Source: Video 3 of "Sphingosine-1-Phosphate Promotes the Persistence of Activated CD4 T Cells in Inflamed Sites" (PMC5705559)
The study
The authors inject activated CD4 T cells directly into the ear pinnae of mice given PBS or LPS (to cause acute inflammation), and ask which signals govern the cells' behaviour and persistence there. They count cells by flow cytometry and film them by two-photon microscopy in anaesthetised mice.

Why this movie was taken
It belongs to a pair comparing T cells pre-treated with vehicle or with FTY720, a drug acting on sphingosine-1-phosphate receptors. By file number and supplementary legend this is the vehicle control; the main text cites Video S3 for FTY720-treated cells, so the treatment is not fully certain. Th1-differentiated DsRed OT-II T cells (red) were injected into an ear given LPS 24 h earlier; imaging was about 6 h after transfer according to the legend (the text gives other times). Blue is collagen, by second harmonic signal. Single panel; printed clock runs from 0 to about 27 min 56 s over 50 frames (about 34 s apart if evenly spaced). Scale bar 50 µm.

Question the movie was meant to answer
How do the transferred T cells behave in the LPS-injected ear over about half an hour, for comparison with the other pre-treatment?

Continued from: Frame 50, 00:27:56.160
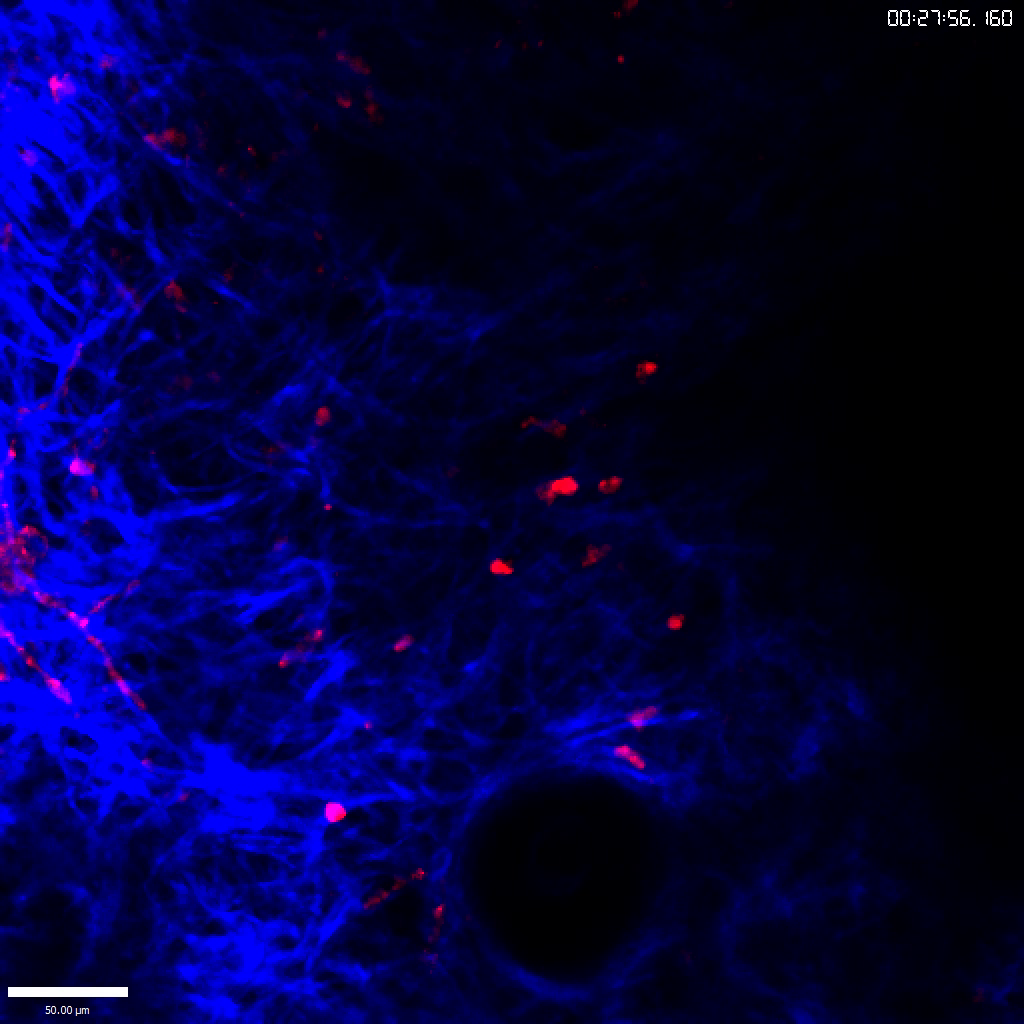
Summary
Th1 cells placed directly in inflamed dermis crawl unevenly through the collagen, by cycles of protrusion, body squeezing and rear retraction. Between 0 and 8 min a few cells averaged about 3–4 µm/min, while many reshaped without travelling. The mobile cell of the loose group re-aimed by 8 min and by 16 min had made a burst of 6–7 µm/min after a pause, so part of its modest average speed is time spent stopped. By 20 min it lay on its dimmer neighbour's position, and their joint signal suggests the two stayed overlapped or attached to the end. The longest path was made by a faint cell: it followed a collagen band, paused against an anchored cell, apparently squeezed past it at 18–20 min and ended roughly 75 µm from its start, if its identity held through that overlap. A bright cell near the follicle only shuttled, its two-lobed steps largely cancelling. Near 24–26 min the cell above the rim completed a clear step onto a collagen bundle. At least nine followed cells, including the bright round one, ended within 7 µm of where they began. Cells faded and appeared mainly in the dense collagen, probably by changing depth. Actin and actomyosin are the likely motors but were not imaged.

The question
The transferred T cells mostly persist in the inflamed ear for half an hour, as a mixture of stop-and-go crawlers and cells that stay put while often changing shape. The frames at 0, 8, 16 and 20 min show the mobile cell of the loose group relocating while several neighbours keep their places; 28 min shows most of the group still present. I saw no shared direction of travel, though I traced only some cells.

The movie answers partly: it shows behaviour clearly, but one optical view gives no exit rate. In the paired movie only about seven cells could be followed long enough, most of them nearly stationary; that is too few to separate a drug effect from differences between fields, and treatment here is not fully certain, so the pair alone does not settle the role of S1P receptors.

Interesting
The faint cell kept to a collagen band for about 17 min, and two cells near the follicle came to lie along a bundle and the rim by 28 min. Fibres may guide them, or follicle-derived chemokines may hold the latter two. Confidence is low to moderate, from three cells. Measuring track angles against local fibre angles in three dimensions, with chemokine receptor blockade, would separate these.

Several cells keep extending and retracting while staying in place, and one shuttles over about 10 µm. They may be tethered, trapped or holding antigen-independent contacts with unlabelled cells. I am fairly sure of the behaviour, not its cause. Labelling dendritic cells and macrophages, blocking integrins and adding a viability dye, especially for the motionless round cell, would test this.

Fixed, branching strands began saturated and became dim and beaded by 8 min; other segments, beside the follicle and at a branch tip, flared first and then faded in the same way. T-cell and collagen signals did not follow, so a change in laser power or focus does not explain it, and bleaching alone does not explain the flares. Nerve, vessel or other autofluorescent tissue altered by the laser is possible. Identity is very uncertain. Vessel, lymphatic and nerve labels, plus imaging an uninjected ear, would resolve it.

